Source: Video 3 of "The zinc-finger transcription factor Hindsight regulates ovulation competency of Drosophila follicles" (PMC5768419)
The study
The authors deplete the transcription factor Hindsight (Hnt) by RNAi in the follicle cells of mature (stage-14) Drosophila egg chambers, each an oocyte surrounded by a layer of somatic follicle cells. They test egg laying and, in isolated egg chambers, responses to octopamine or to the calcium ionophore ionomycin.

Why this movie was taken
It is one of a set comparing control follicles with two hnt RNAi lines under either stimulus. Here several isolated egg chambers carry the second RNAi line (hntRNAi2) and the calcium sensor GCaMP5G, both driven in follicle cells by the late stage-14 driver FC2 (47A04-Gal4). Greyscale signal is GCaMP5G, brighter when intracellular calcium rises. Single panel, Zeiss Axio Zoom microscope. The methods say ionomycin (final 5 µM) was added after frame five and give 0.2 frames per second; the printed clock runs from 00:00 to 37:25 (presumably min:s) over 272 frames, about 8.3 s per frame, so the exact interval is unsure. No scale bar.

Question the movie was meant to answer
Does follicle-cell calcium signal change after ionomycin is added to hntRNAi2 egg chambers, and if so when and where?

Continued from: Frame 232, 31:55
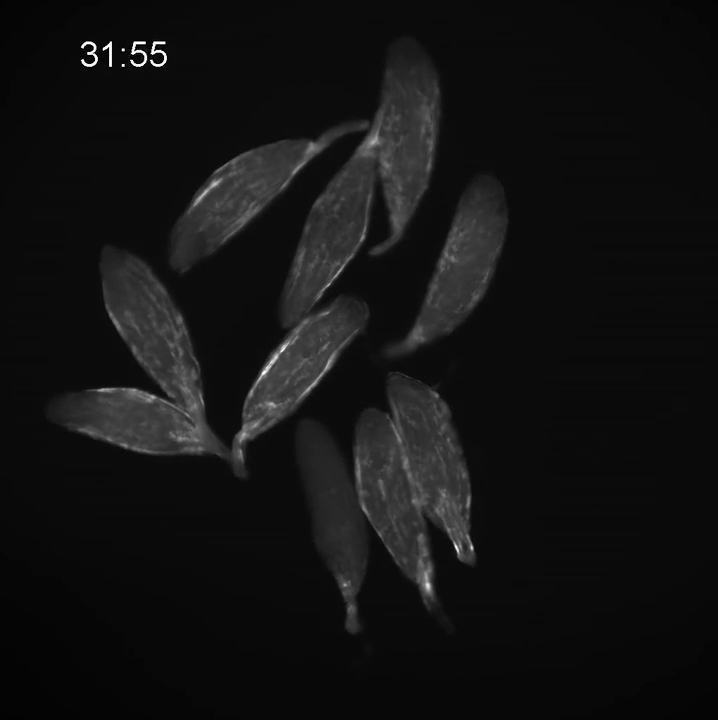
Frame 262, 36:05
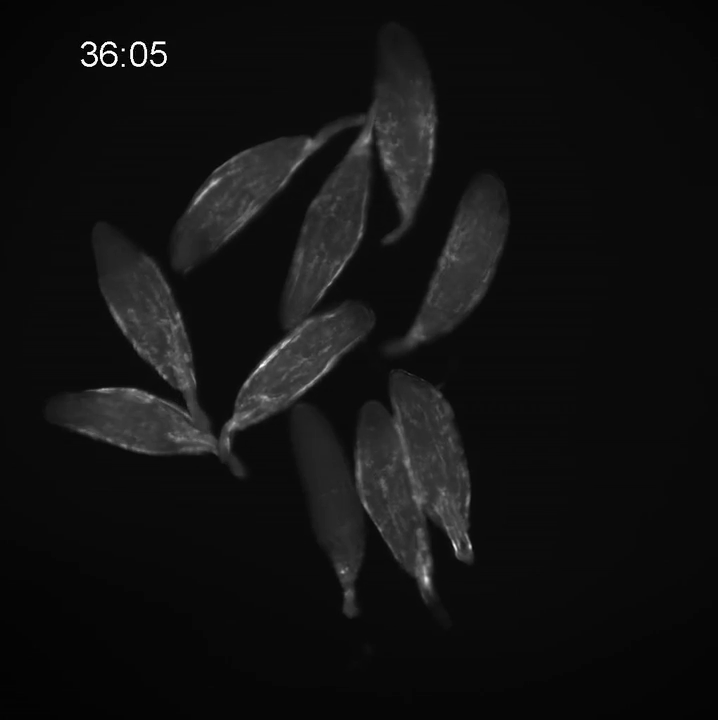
The follicle layer keeps retracting in one responder and starts to do so in a second, about 30 minutes into the tissue-wide calcium rise. In the upper of the central chamber's two outer neighbours, the dim posterior cap doubles from about a seventh to more than a quarter of the chamber's length by 36:05, and a shoulder forms where the GCaMP5G-positive layer stops as it slides anteriorly and bares the oocyte. In the topmost chamber the streaks begin to slide forward from about 34:50. Both chambers also shift as a whole, so tilt could exaggerate the caps, but not the movement of streaks away from the tip.

No new calcium wave precedes this. The topmost chamber's posterior end had already lost its calcium signal minutes earlier, so a slow local weakening of the posterior layer, perhaps by residual Mmp2 activity, would fit, but the protease is not shown.

In the first responder's lower neighbour, the posterior tip turns smooth and dim and moves slightly beyond streaks that stay put, possibly a third layer starting to open. The bared caps resemble the dim chamber's body, supporting earlier layer loss there. The other layers fade only slightly.

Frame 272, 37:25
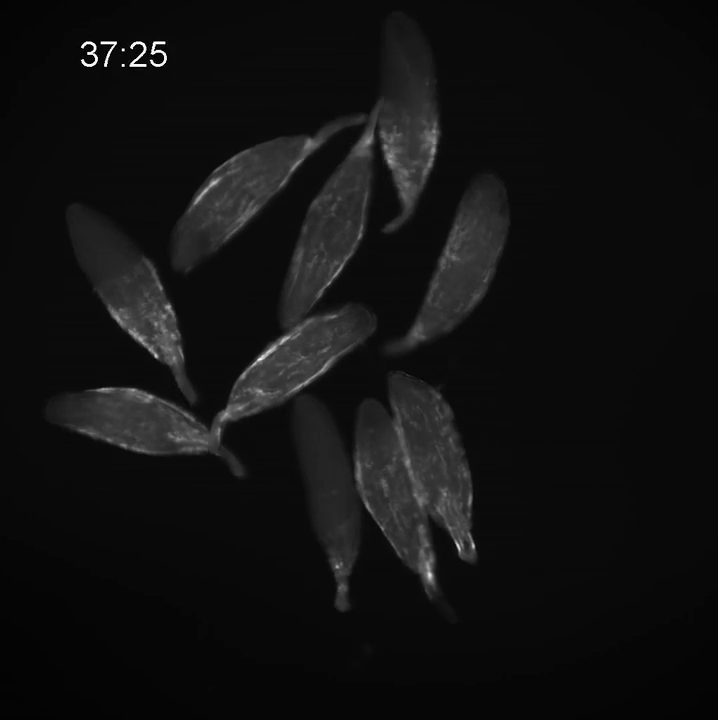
Follicle layers are now clearly retracting in two responders, about 31 minutes into the calcium rise. In the upper outer neighbour of the central chamber, the layer's edge slides anteriorly, baring close to half of the oocyte by 37:25. The topmost chamber follows to about the same extent, fastest from 36:45. Tilt does not explain this, because the GCaMP5G-positive layer shortens against its own oocyte. Once begun, the pace is close to normal: in cultured follicles the posterior half takes about ten minutes (PMC4608792).

In both, the remaining layer turns brighter and more granular, its long streaks lost. Cells bunching together as the layer contracts would put more sensor in the same area, although a further calcium rise could add to it. Both chambers also shift posteriorly, perhaps as the contracting layer pushes the oocyte out.

Six other responders hold their faded plateau, and the first responder's lower neighbour shows only a slightly longer dim tip. Thus these hnt RNAi cells can raise calcium, and clear rupture comes in two of nine so far. That is no proof of a defect: in the companion control movie only one of about a dozen chambers ruptures by the same clock time.

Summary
In normal ovulation, as known from other work, octopamine acting through Oamb raises follicle-cell calcium, activating Mmp2; the posterior layer breaks and slides anteriorly off the oocyte (PMC4608792). Ionomycin bypasses the receptor. Ten hntRNAi2 chambers began at low calcium with local flecks and brief anterior rises (00:00 to about 05:15). All shifted in one step between 00:20 and 00:30, probably as drug was added. A tissue-wide GCaMP5G rise began at 05:55 in one chamber and reached nine whole layers by 06:55, probably as drug spread across the group; the dim chamber responded only at its appendage base. Signal levelled off between 07:35 and 13:00, then declined slowly, most completely at some posterior ends, so bleaching alone does not explain it. From about 30:00 the upper outer neighbour of the central chamber, then from about 34:50 the topmost chamber, retracted; by 37:25 about half of each oocyte was bare. A third may have been starting. The dim chamber had probably lost most of its layer beforehand.

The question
Yes: follicle-cell calcium rises after ionomycin, along the body in nine of ten chambers and at the appendage base in the tenth. Compare 05:15 with 06:20, when early responders are bright, and 08:15, when signal covers flanks and bodies, often strongest at the appendage base and weaker at some posterior ends. Raised signal persists, declining, at 27:10. The delay of more than five minutes is not abnormal: companion control layers begin at about 07:35 and hntRNAi1 layers at about 08:10. So Hnt-depleted cells can still raise calcium at about the usual time. Whether the rise is as large as normal is not settled, because the movies start at different brightness; there is no vehicle comparison, and Hnt level in each chamber is unknown. Few ruptures here do not show a defect, since only one of about a dozen controls ruptures in the same time.

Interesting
1. Follicle cells at the appendage base show calcium transients without the tissue-wide response (00:20, 01:20), in chambers that do not touch as well as those that do (04:25). They could be a more excitable anterior population, or damaged by dissection. The rises are fairly sure, the cause is not. Image undisturbed chambers with a calcium-insensitive reference marker, with and without calcium in the medium.

2. Two layers begin to retract about 24 and 28 minutes after their calcium rises, without a new wave, then move at about the published pace. A slow step such as Mmp2 activation or matrix digestion could set the delay; late retraction could also be degradation of ailing tissue. In the topmost chamber the posterior signal had already fallen to its pre-drug level (27:10), which could mean early trimming, but another chamber lost it without retracting. Retraction is sure, mechanism unknown. Follow controls and RNAi follicles for about three hours, with Mmp2 inhibition, a gelatinase assay and a viability dye.

3. Retracting layers become brighter and granular (37:25), as they also do in the control's ruptured chamber. Cells bunching by contraction probably concentrate sensor, but a second calcium rise is possible. The change is fairly sure, its meaning is not. Use a ratiometric sensor with a membrane marker, and block myosin to test contraction.

